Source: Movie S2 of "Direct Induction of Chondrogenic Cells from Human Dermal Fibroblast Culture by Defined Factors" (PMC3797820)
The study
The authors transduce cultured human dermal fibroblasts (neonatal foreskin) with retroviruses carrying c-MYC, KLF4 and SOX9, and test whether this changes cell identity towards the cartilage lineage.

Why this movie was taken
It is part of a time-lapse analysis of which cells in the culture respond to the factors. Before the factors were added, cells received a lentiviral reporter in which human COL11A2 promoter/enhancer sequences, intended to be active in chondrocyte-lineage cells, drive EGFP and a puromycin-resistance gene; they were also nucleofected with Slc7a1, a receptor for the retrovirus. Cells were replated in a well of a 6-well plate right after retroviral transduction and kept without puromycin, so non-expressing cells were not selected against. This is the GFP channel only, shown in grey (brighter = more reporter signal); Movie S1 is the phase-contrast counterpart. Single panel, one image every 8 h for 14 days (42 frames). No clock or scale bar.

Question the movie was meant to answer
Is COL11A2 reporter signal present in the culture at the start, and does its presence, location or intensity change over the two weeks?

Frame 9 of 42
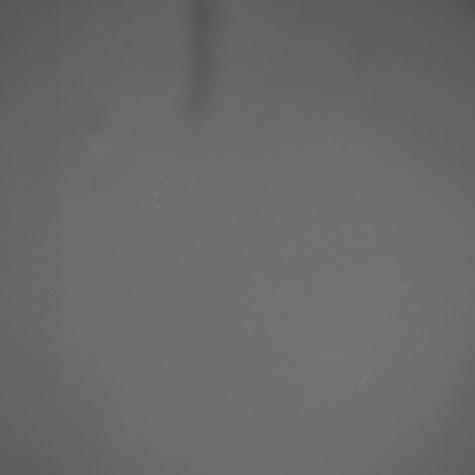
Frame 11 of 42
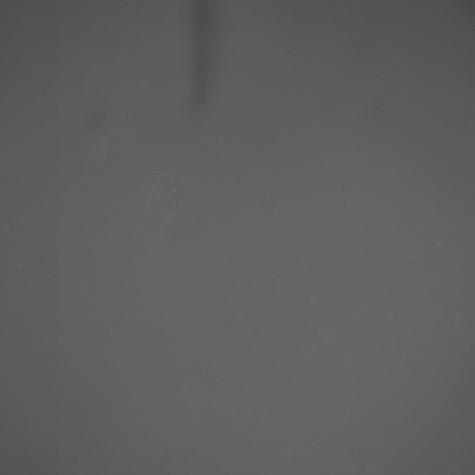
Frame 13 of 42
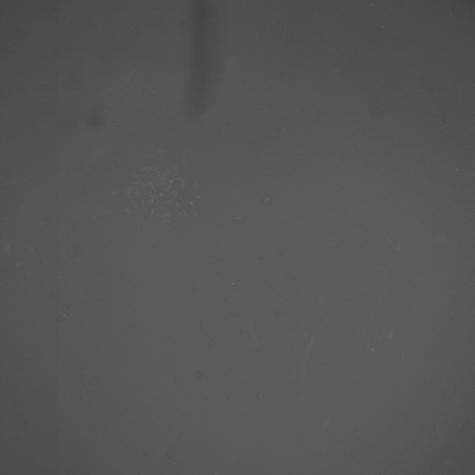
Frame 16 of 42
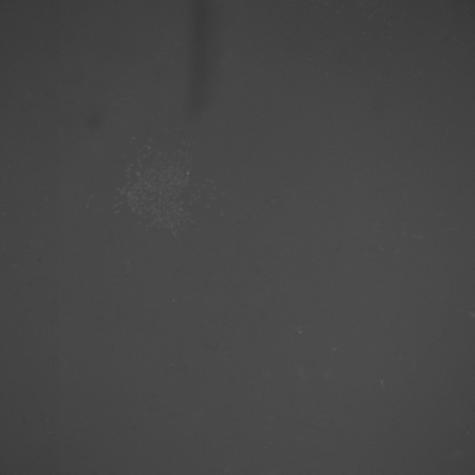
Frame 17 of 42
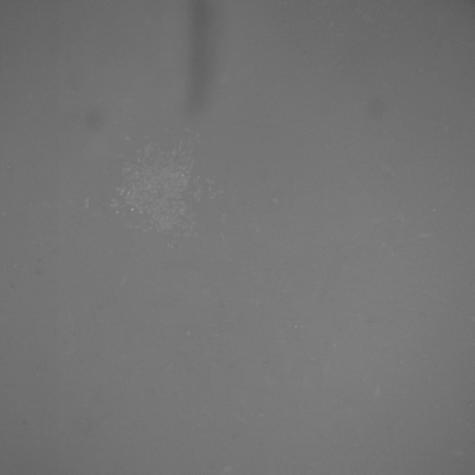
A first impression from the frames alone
Reporter output has two phases: weak and constant during fast doubling, then a steep rise as growth slows. Seen: signal per cell stays about level from about 12 to 80 cells (frames 9-13). From about frame 16, while the doubling time lengthens, signal above the haze starts a sustained climb. The rise begins while colony area is still doubling, so it precedes the halt in spreading. Inference: either division dilutes a constant EGFP supply and slowing lets it accumulate, or a community-size or contact threshold boosts the enhancer, as mesenchymal condensation does in embryonic cartilage. The slowing and the rise coincide, so this movie cannot divide dilution from induction.

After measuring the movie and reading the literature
Reporter glow builds up as one colony crowds
In the one glowing colony filmed, of human skin cells being turned towards cartilage, light per cell was roughly level while cells doubled about every 15 hours and then rose as the colony crowded; a long-lived fluorescent protein that is no longer diluted by division could explain much of the rise, but the cells become too dense to count well enough to prove it.

One colony can be measured, so every statement here concerns n = 1. The test that matters most failed: my cell counter saturates. Given real phase images shrunk to mimic a monolayer 1.5 times denser, it missed up to a third or more of the cells, and a second overlaid layer was nearly invisible. Numbers in the colony core after about frame 16 are lower limits.

What is seen. The phase movie shows the same field, aligned within a pixel. The colony grew from about 11 cells at frame 9 to 60-88 at frame 13. GFP per counted cell stayed at 71-109 units through frames 11-16, then read 208 at frame 20 and 472 at frame 25; the last is an upper limit. With the finest detector in a fixed central disc, roughly a twofold rise from frame 16 to 20 survives. So the level phase and the direction of the rise hold; its steepness does not. Nor is the onset secure: a 1.33-fold step at frame 17 coincides with a haze jump, and one simulated video codec lost up to a quarter of signals as weak as the early colony's.

Slowing is less certain than the reader thought. Counted doubling went from 15-17 h to 24 h, but saturation contributes. Colony area doubled in about 23-25 h both before and after frame 16, and slowed clearly only after frame 20. The rise does begin before spreading stops.

What is not settled is cause. If EGFP is stable and production per cell is fixed early, the model predicts 66-79% of total GFP at frame 20 for most baselines before the frame-17 step, and 86-112% for baselines including or following it. At frame 25 it predicts 51-90% overall. With a 26 h half-life it reaches only 39-61% at frame 25 and about 21% at frame 39. Undercounting biases all of these low. Total GFP shows no sustained acceleration. Two other patches of similar counted density stayed dark, so crowding alone did not switch on those cells, though they may lack the factors or reporter.

My judgement is that accumulation of long-lived protein, with packing and stacking, most likely explains most of the rise (60%, inferred). A real increase of up to about twofold, or more if EGFP is short-lived, remains possible.

The paper shows this colony's course qualitatively, weak at 5 days, strong and multilayered at 14. I found no per-cell plot. That protein builds up when growth slows is known (PMC5683663). A constitutive nuclear marker with destabilised EGFP would settle it.

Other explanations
1. Real increase in reporter output with crowding, contact or colony size. Some increase about 45%; dominant about 25%. For: the early-baseline shortfall, larger if EGFP decays. GFP per counted cell is higher in core than rim at frame 20, 70 to 310-405, but the counter saturates in the core and the rim includes edge blur and GFP-negative neighbours, so this is weak. Against: no threshold seen in total GFP; two other patches (2 of 2 sampled) with similar counted density stayed near zero GFP (-0.5 to 0.2), so crowding alone did not light those cells; whether they carry reporter or SOX9 is unknown.
2. Time since transduction or ongoing reprogramming, independent of size: cannot be excluded. Weak patches at top right and left brighten on different schedules, untracked.
3. Imaging: the frame-17 step (1.33-fold) and loss of weak signal in compression (up to about 1.3-fold in one simulated setting) could create part of the early flat-then-rise shape; about 40% that they shape the apparent onset, under 10% that they explain the whole rise.
4. Counting saturation: certain to exaggerate the rise per cell after frame 16, and part of the apparent slowing.
5. Brighter subclones taking over: about 5%, not tested.

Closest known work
PMC3797820 (source, passages and figures opened): same colony, weak then strong GFP with multilayering. Left as new: only the per-cell estimate and its loose tie to growth, in one colony.
PMC5683663 (opened, dilution passages): in B. subtilis GFP abundance falls with faster growth, by dilution and by lower translation efficiency. Same principle; differs in organism and in comparing growth rates across conditions.
PMC3332490 (opened, short abstract): mouse fibroblasts with c-Myc, Klf4, SOX9; same conversion, no COL11A2 reporter kinetics.
PMC2377270 (search abstract only): E. coli GFP dilution used to follow division.
PU.1 accumulation with cell-cycle lengthening (Kueh et al.) is recalled only; the id tried was not in the open collection and two searches did not find it.
Searches on density or condensation and Col11a2/chondrogenic reporters gave no close match among the results listed.

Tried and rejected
Threshold segmentation in frames 1-9 caught haze near the needle, dropped. Fixed 55 px mask too noisy before frame 15. Counting as first done: failed its positive control above about 1.25-fold of frame-14-17 core density. Phase texture scale (spectral centroid 0.20-0.22 cycles/px throughout) suggests no large rise in density, but was not calibrated, so not used. JPEG and MJPEG kept mean signal, but MPEG-4 lost up to about a quarter at relevant levels, so my earlier dismissal of the codec was too strong. Clipping: not seen in frames 9-25. Other clones as replicates: too weak to count.

